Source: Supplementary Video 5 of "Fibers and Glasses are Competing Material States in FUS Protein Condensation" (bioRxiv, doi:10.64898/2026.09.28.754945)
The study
The authors work in vitro with purified wild-type FUS protein tagged with mGFP, with no cells present. FUS forms dense, initially liquid-like condensates in a surrounding dilute phase, and it can also form amyloid-type fibers. They add seeds (fragmented, preformed FUS fibers) to start fiber growth and film by confocal fluorescence microscopy.

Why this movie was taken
It belongs to a series in which condensates were left for different times before seeds were added (1, 24 or 48 h). This one is the 1 h sample. Left panel: FUS-mGFP (green). Middle: proteostat (white), a dye that fluoresces when bound in cross-beta structure, so it marks seeds and fibers. Right: merge, with the clock. A volume was imaged every 20 min for 12 h; the printed clock runs from 0 to 720 min. The frames are probably maximum intensity projections, as in the matching figure. Scale bar 10 µm.

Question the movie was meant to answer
After seeds are added to condensates incubated for 1 h, what happens over 12 h to the condensates and to the proteostat signal, and where?

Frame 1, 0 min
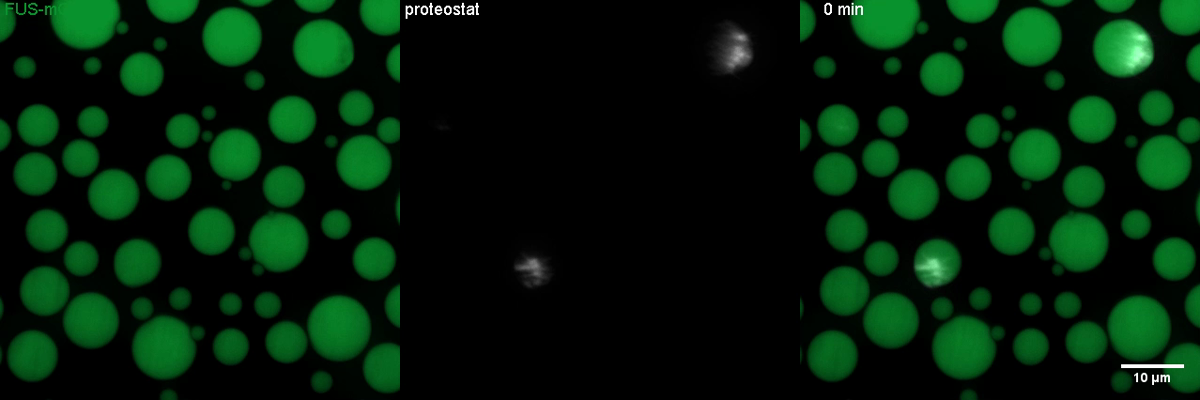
FUS here is split between two coexisting phases: dense condensates, held together by many weak, short-lived contacts, and a dilute phase that exchanges molecules with them. Amyloid-type fiber is a third, more ordered state in which FUS stacks into cross-beta structure. In other amyloid systems, starting a fiber is the slow step; a preformed seed bypasses it by offering ends that template incoming monomers. The experiment asks whether seeds convert FUS from 1 h condensates, where fibers grow, and which pool pays for them.

At the start, FUS is still overwhelmingly condensed and not detectably fibrous. The condensates are smooth and round, about 2 to 10 µm across, as expected when surface tension shapes a liquid, although roundness alone does not prove they still flow. FUS-mGFP fills most of them evenly, and the dilute phase is nearly dark, so it holds far less protein. Proteostat marks ragged clumps at just two condensates, plus a trace at a third; these are most likely the added seeds, perhaps with some early growth. In the larger seeded condensate, FUS-mGFP is slightly patchy where the clump sits, which suggests that the seed material displaces some of the dense phase. A projection cannot settle whether seeds are inside or on the surface. The unseeded neighbours serve as internal comparisons.

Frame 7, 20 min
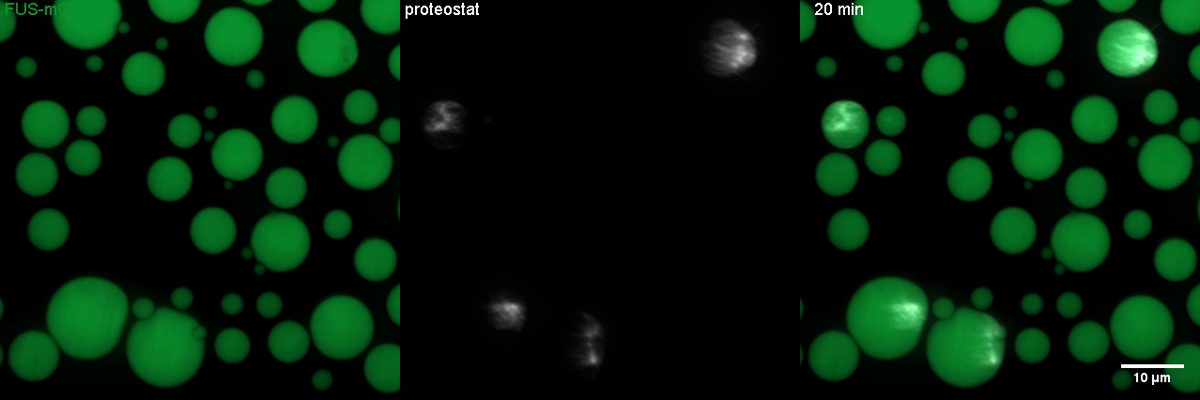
The condensates around the lower seed clump have almost certainly fused, and fibers are extending within seeded dense phase. The seeded condensate and three neighbours have vanished from their places, while two adjacent condensates have swollen from about 9-10 to 12-13 µm. Both now carry proteostat-positive clumps at one flank. Their rounded outlines show that most of the material still flows enough to coalesce and relax within 20 min, which roundness alone could not establish. Fibers may have helped by bridging neighbours, but settling or chance contact could also have done so.

In the condensate that had only a trace, proteostat now marks a network across most of its width. In the upper seeded condensate, streaks spread from the clump through the interior, with faint strands just beyond its edge. This fits templated elongation fed by concentrated FUS, although newly arrived seeds could add signal, particularly at the second swollen condensate. Seeded condensates remain rich in FUS-mGFP, and most others show no proteostat, so conversion is local and partial.

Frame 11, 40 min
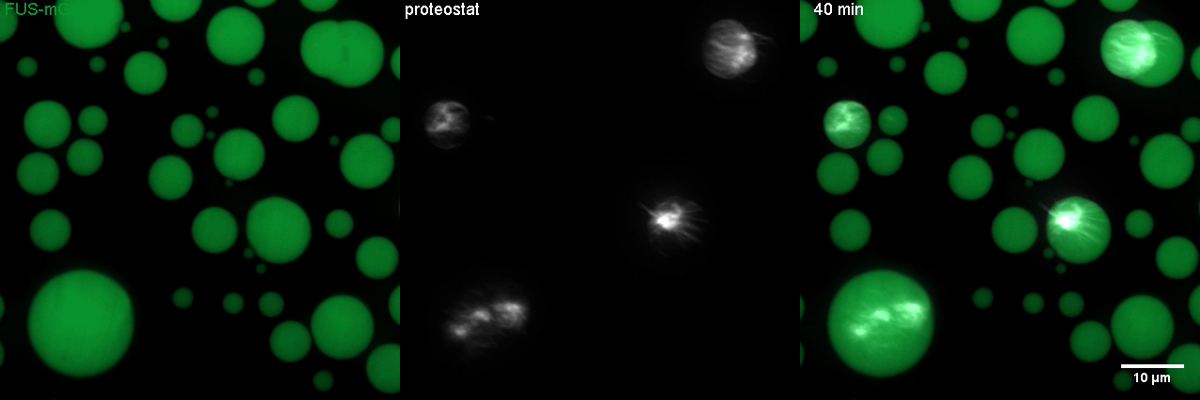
Condensates are coalescing around fibers, so FUS from several droplets is pooled into fewer seeded ones. The two swollen lower condensates have become one of about 17 µm, and three smaller neighbours are gone. If all were spheres, their summed volumes predict about that size, so fusion alone explains the growth. Proteostat-positive clumps remain distinct inside it: the dense phase flowed into a sphere while fibers stayed together as structures it could carry.

A condensate that lacked proteostat now holds an intense clump with strands radiating through its interior and past its edge. Such a sudden appearance suggests a newly landed seed cluster that elongated quickly. Its neighbour has vanished and it has enlarged accordingly, so fibers may have bridged the pair.

At the upper seeded condensate, an unseeded one now overlaps without rounding up with it, while strands from the clump already run into the overlapped part. The two have therefore probably joined, and the fiber network may resist relaxation, but projection or fusion caught midway could look the same. A small neighbour of the left seeded condensate carries a faint proteostat streak; the other unseeded condensates show none.

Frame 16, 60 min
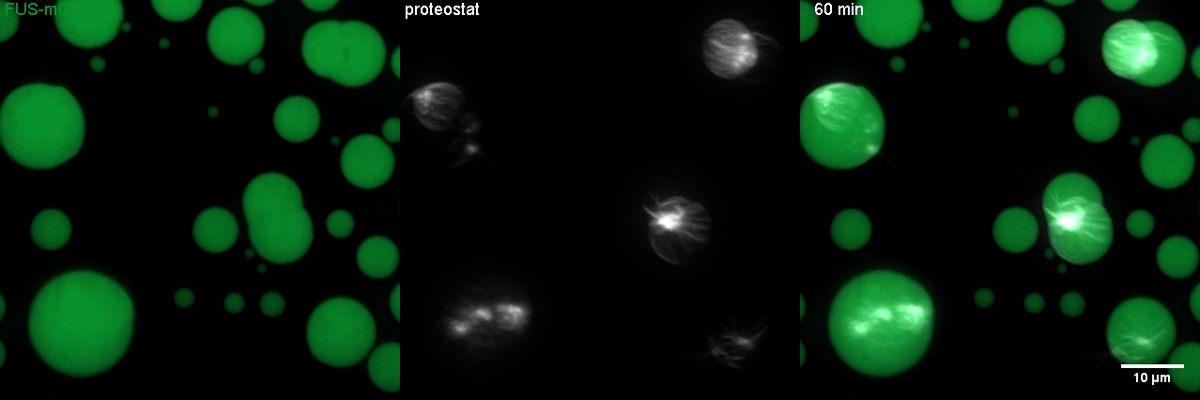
Fusion and fiber growth are again occurring together. The left seeded condensate has grown from about 7.5 to 14 µm as its neighbours vanished; these alone may not supply enough volume, so it probably also took in condensates from outside the field. Its fiber network, still rounded and about its former size, sits inside as a distinct body, with fibers bending in arcs. At the opposite flank, proteostat marks smaller clumps, one extending strands into the dilute phase. One probably came from the small neighbour, where a faint proteostat streak was already present at 40 min.

At lower right, fibers appear in a newly enlarged condensate, whose size matches fusion with two lost neighbours, probably after seeds landed.

The central seeded condensate has gained a nearly fiber-free lobe but keeps a waist, with strands arcing along its original boundary. The upper pair is unchanged after 20 min, making ordinary mid-fusion less likely; a resisting network or overlap remains possible.

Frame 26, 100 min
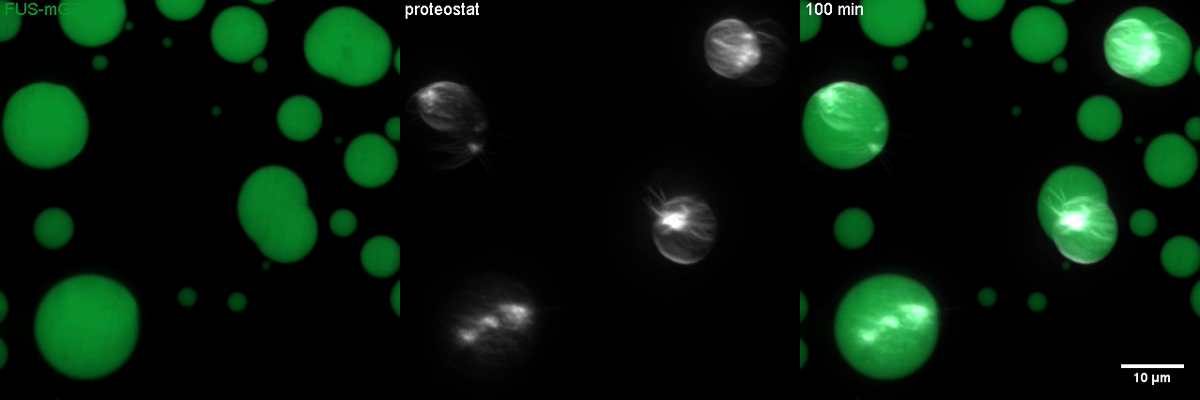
Fiber networks now appear to hold the shape of the dense phase they grew in, while fiber-poor FUS still flows around them. The central condensate's roughly 7 µm neighbour has vanished by 80 min, and the nearly fiber-free lobe has grown from about 10 to 11 µm, close to their summed volume. The fiber-filled lobe stays near 10 µm and the waist persists, which fits an elastic network resisting surface tension. Proteostat brightens along this lobe's lower boundary, so fibers probably accumulate or align there, and strands reach into the enlarged lobe.

The upper pair has largely lost its notch as its fiber-poor lobe swelled, perhaps after fusing with material outside the field, and more strands fan into it. Slow, network-limited fusion therefore looks likely.

Fibers also keep growing outward. Strands from the left condensate's flank clump lengthen from roughly 6 to 9 µm since 60 min and others bristle from the central one, so growth is not confined to dense phase.

The lower-right seeded condensate and its neighbour have left the view, probably after fusing outside it; this is not evidence of dissolution. Other unseeded condensates still lack proteostat.

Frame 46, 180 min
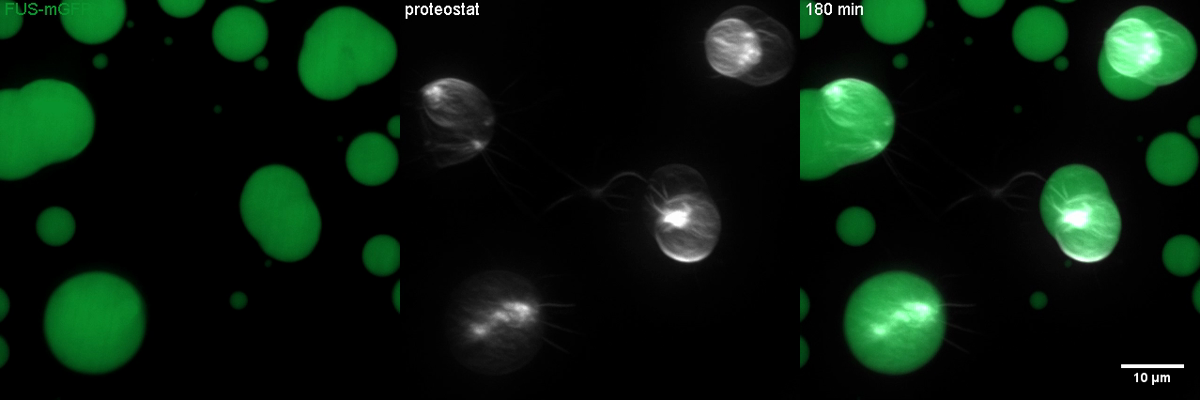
Fibers are lengthening through the dilute phase and beginning to link condensates. Strands project from the left, lower and central condensates. By 180 min a curved bundle joins the central one to a faint branched node, from which strands lead toward the left condensate. The node, first visible at 160 min, may be escaped fibers or a drifting cluster captured by chance. Distant growth probably uses dilute FUS, and unseeded condensates are already paying slowly: the upper one has lost nearly a fifth of its volume since the start, about 8% of it since 100 min, without proteostat. In hnRNPA1 too, fibrils are thought to draw on dilute monomer or dissolving droplets [PMC10533390]. Ripening could also contribute.

Seeded condensates also keep fusing. The left one joined material at the field edge by 140 min, and the upper one gained a fiber-free lobe by 160 min as its roughly 7 µm neighbour vanished. Neither has rounded up, and their fiber-filled parts keep their outlines, which fits network-limited relaxation.

Proteostat now faintly outlines the once fiber-poor lobes of the central and upper condensates. Fibers have probably spread there and bent along the interface, although preferential surface growth is possible.

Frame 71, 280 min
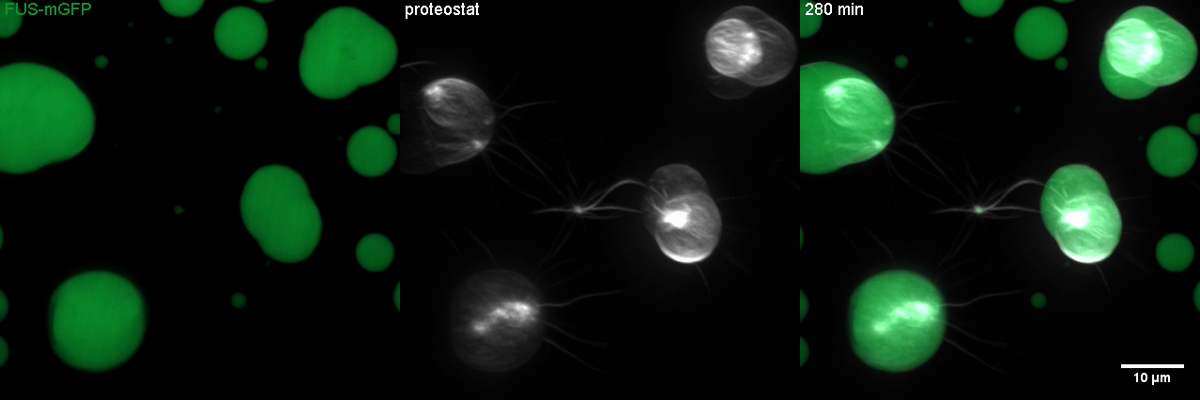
Fiber growth has now shifted largely outward, building a network through the dilute phase between seeded condensates. Strands from the left and lower condensates lengthen and multiply, some from the left one approaching the node, while the central condensate's link appears as at least two strands. By 220 min the node has moved a few micrometres, become compact and gained an FUS-mGFP spot; it probably captured a small droplet, although FUS could also have condensed on the fibers. This persistence makes an anchored junction likelier than a chance drifting cluster.

The left condensate lost its upper notch by 200 min as its fiber-poor part swelled, probably by fusion beyond the field, yet its network keeps its old outline. At the upper condensate, proteostat faintly outlines the newest lobe by 240 min, so fibers probably follow or grow along interfaces.

The lower condensate has become slightly smaller and flatter-sided, perhaps from FUS consumption plus internal stiffening. Isolated condensates also keep dissolving: the upper and right-hand ones have each lost roughly a quarter of their volume since the start, probably replenishing a dilute phase drained by fibers. The upper one lacks proteostat, but a faint loop appears at the right-hand one at 280 min. Another condensate disappeared by 220 min, perhaps moving to the field edge.

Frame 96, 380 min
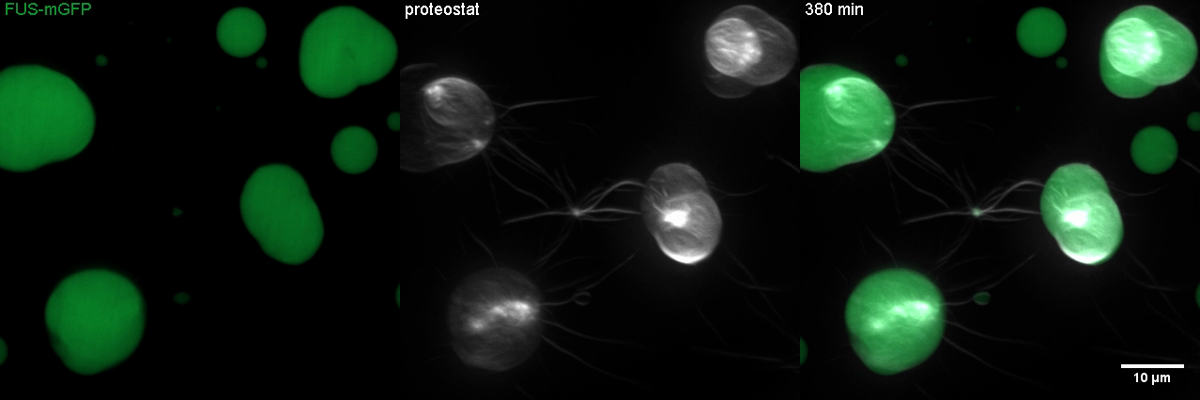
Fiber-bearing dense phase is now visibly losing liquid, and fusion can refill it. In the lower condensate a thin crescent along the far flank dims by 300 min and widens to about 2 µm while the outline persists. At 360 min a bulge joins this condensate, and by 380 min a droplet at the field edge has also vanished; the flank refills and swells. Liquid FUS therefore probably flows back into a drained fiber scaffold.

Isolated condensates dissolve faster. The right-hand and upper ones each lose about a fifth of their volume, and the tiniest droplets fade, which fits supply of fibers through the dilute phase. Ripening may contribute, but no large condensate grows except by fusion. The right-hand condensate drifts about 3 µm inward and carries a proteostat streak from 300 min with a strand trailing from its edge, so it is no clean unseeded comparison.

One strand from the left condensate extends from about 10 to 17 µm, roughly 4 µm per hour. By 300 min, one from the lower condensate loops around a captured droplet that later dims, so fibers probably wet and bend with its surface.

The upper and central condensates gain fiber-poor bulges by 300 and 340 min, the latter as its lower-right neighbour vanishes. Both largely relax, although fiber-filled lobes keep their shapes.

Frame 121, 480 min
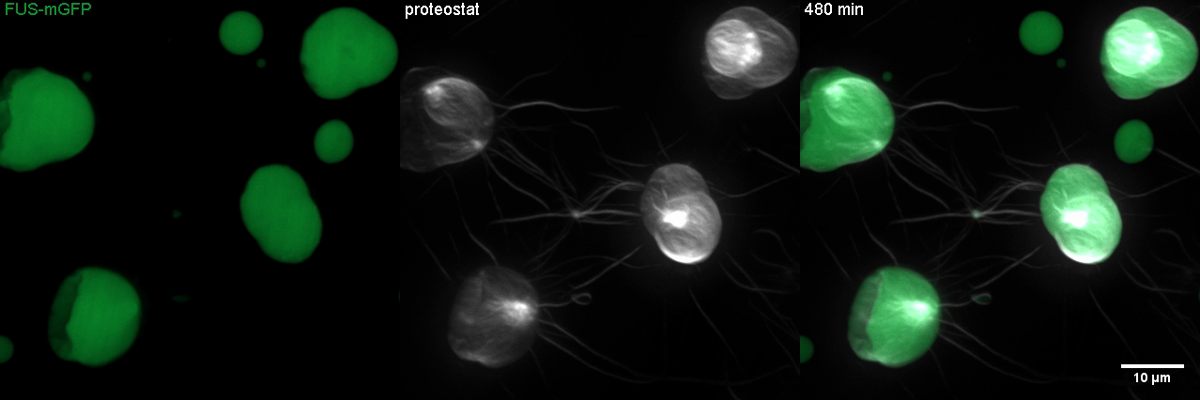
Fiber-rich condensates are losing liquid from inside while their fibers largely keep the outline. In the lower condensate, FUS-mGFP retreats again from 400 min, and the dim zone widens from about 2 to 3.5 µm behind a sharp, uneven front. Proteostat still marks a meshwork there, so dense liquid has probably drained from a fiber scaffold as growing fibers consume FUS. Between 400 and 420 min its bright clump becomes compact at the opposite flank, where the outward strands converge; the network may have rearranged or the whole condensate turned. The left condensate starts to hollow similarly at about 420-440 min, and the looped droplet dims to little more than its fiber rim.

The two isolated condensates each lose roughly a third of their volume, strengthening the case for supply through the dilute phase. The right-hand one also moves about 3.5 µm and elongates from 440 min while its strand lengthens behind it, so growth may be pushing it; a gradient in dilute FUS could also move it.

Liquid can still fuse: the upper condensate gains a fiber-poor bulge at 440 min, largely absorbed by 480 min.

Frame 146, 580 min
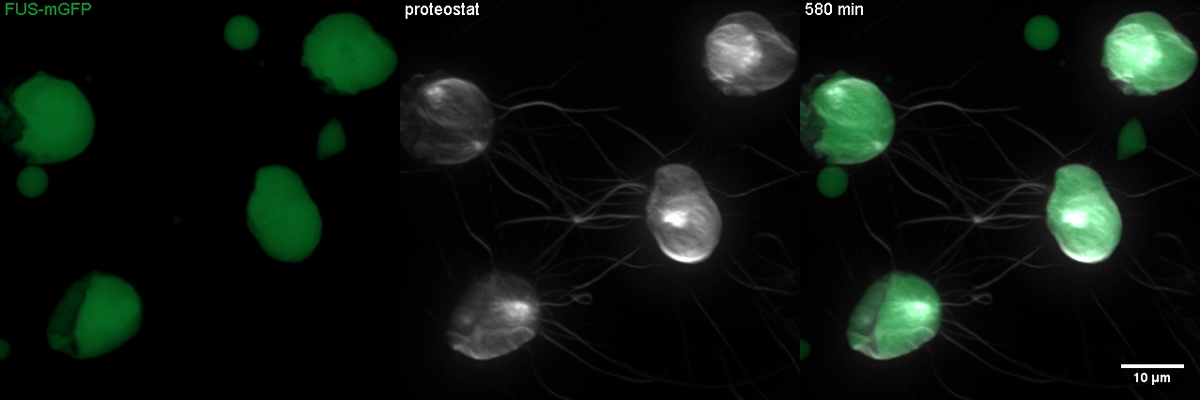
FUS liquid is now retreating in every large fiber-bearing condensate except the central one, and fibers increasingly set the remaining shapes. The left condensate's dim zone widens behind a ragged front, while the upper one develops a serrated flank from 500 min. In the lower condensate the drained flank sinks inward and proteostat sharpens along its lower rim, so the scaffold is probably buckling and holds its outline only for a time. The central condensate instead narrows at its originally fiber-poor lobe, while the fiber-dense one keeps its shape.

Fibers still lengthen between condensates: a strand from the central condensate grows toward the left one and by 580 min nearly meets its strands.

The upper unseeded condensate loses about half its volume yet stays round and proteostat-negative, and nearby tiny droplets almost vanish. This strengthens the case for supply through the dilute phase. The right-hand condensate shrinks into a wedge, suggesting that fibers overcome its surface tension. The looped droplet's FUS-mGFP disappears, leaving the fiber loop.

A proteostat-negative droplet drifts in by 560 min beside the left condensate and remains unfused at 580 min; contact is uncertain in projection.

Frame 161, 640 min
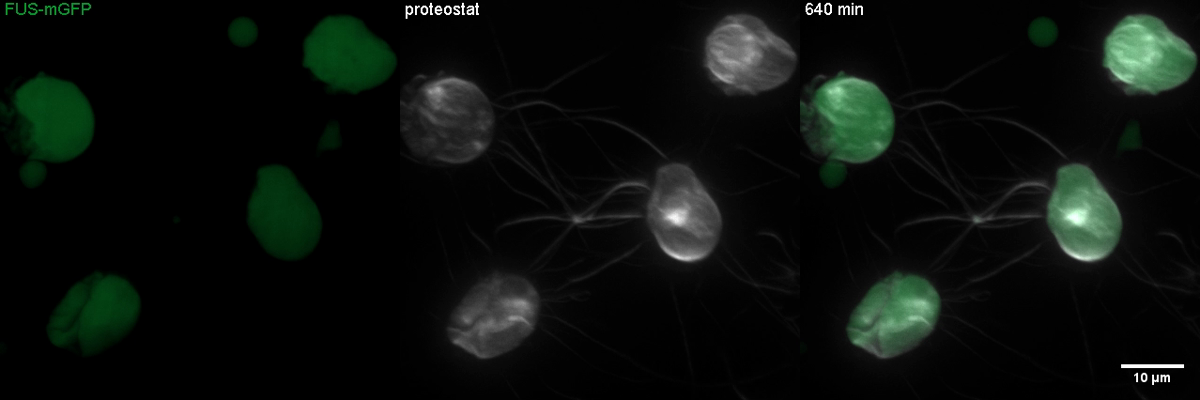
Condensates with little or no fiber keep dissolving while the network closes the gap between condensates, so the remaining liquid FUS is probably still feeding fibers through the dilute phase. The upper unseeded condensate shrinks steadily from about 5.3 to 4.4 µm, losing about 40% of its volume while staying round and proteostat-negative. The right-hand wedge also dwindles. A strand from the central condensate lengthens until, by 620 min, it arches across to the left condensate's bundle.

The drifted droplet shrinks too; it now seems to touch the left condensate's ragged underside, yet has not fused. Fibers there may resist coalescence, though projection overlap remains possible. The large fiber-bearing condensates barely change size, and the left one's drained zone widens only slightly. The node and its links to the central condensate remain.

At 640 min both signals dim and fiber patterns change in every condensate at once, suggesting a shift in the imaged volume. I would therefore not read the lower condensate's apparently refilled flank, weaker clump or fading loop, or the nearly invisible wedge and lower-left edge droplet, as refilling, fiber loss or complete dissolution.

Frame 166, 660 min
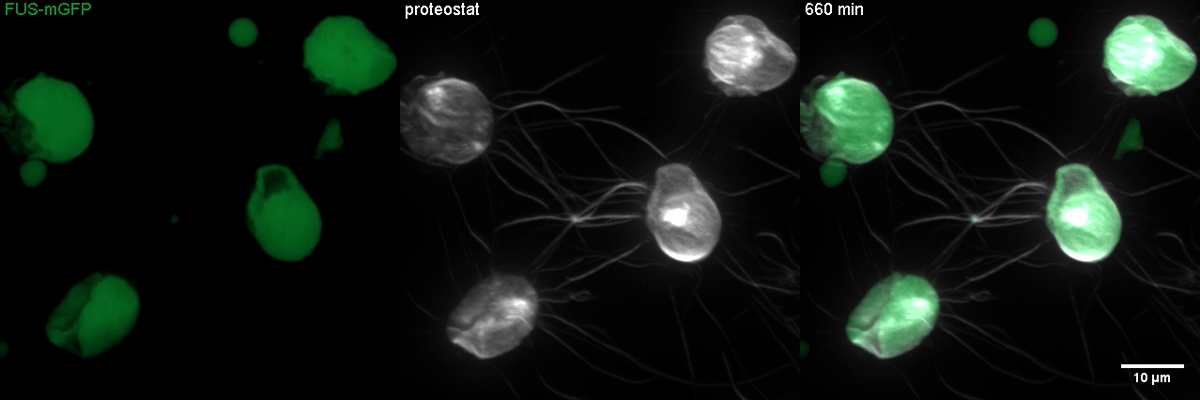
The central condensate has now joined the others in losing liquid FUS while its fibers hold the outline. Its originally fiber-poor lobe has a cavity almost empty of FUS-mGFP, bordered by a thin FUS-rich rim, and proteostat still traces the lobe at nearly unchanged size. If this is a projection, little dense phase remains through most of the cavity's depth. The remaining FUS sits in the fiber-dense lobe around the bright clump. Liquid may drain first where the mesh is coarse and be held by wetting where fibers are dense, as shrinking liquid behaves in other porous materials. The 640 min image may have hidden the start of hollowing.

Both signals are bright again, and the lower condensate's drained flank and the proteostat strands stand out clearly. Fiber patterns, especially in the upper condensate, still resemble those at 640 min more than earlier ones, so the imaged volume probably shifted and stayed shifted; the strands' sudden clarity is not a growth burst. The right-hand wedge persists as a small ragged body, and the drifted droplet remains unfused beside the left condensate.

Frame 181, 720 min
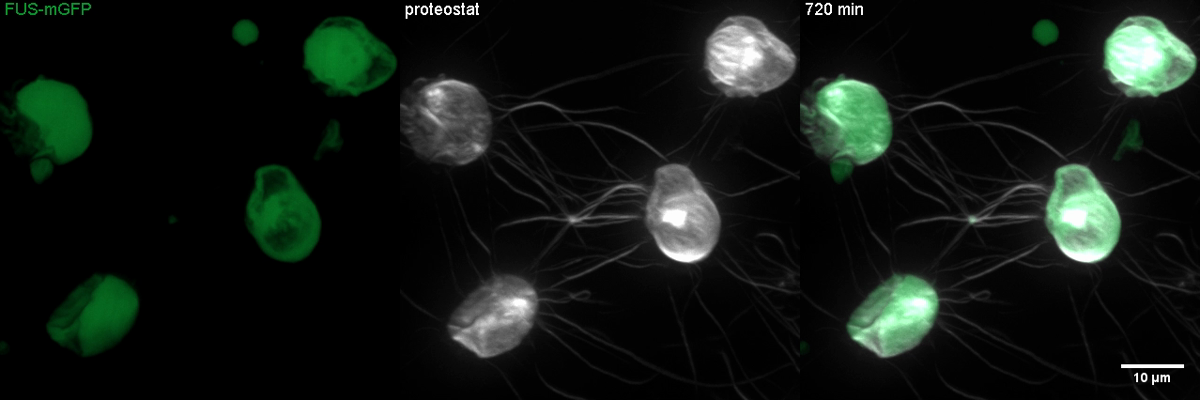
The fiber scaffolds are now emptying from within, as liquid FUS is lost faster than the stiffened shells can shrink. In the central condensate, a second cavity appears inside the fiber-dense lobe by 680 min and spreads, leaving a FUS-rich band near the bright clump and a thin rim. The upper condensate opens a crescent along one flank by 700 min, and its originally fiber-poor lobe dims slightly, then becomes a rimmed cavity between 700 and 720 min. Proteostat outlines barely change, so the shells probably resist collapse until dilute phase abruptly replaces the lost liquid, by breaking in or by forming internally. Dense fibers in the central lobe delayed draining but did not prevent it.

The proteostat-negative upper droplet shrinks from about 4.4 to 3.9 µm, losing a third of its volume, the wedge fades to a ragged remnant, and the drifted droplet becomes small and angular, perhaps gripped by fibers. After 12 h, condensates have fed a persistent fiber network inside and between them, but conversion remains incomplete: substantial dense FUS survives, especially in the left and lower condensates.

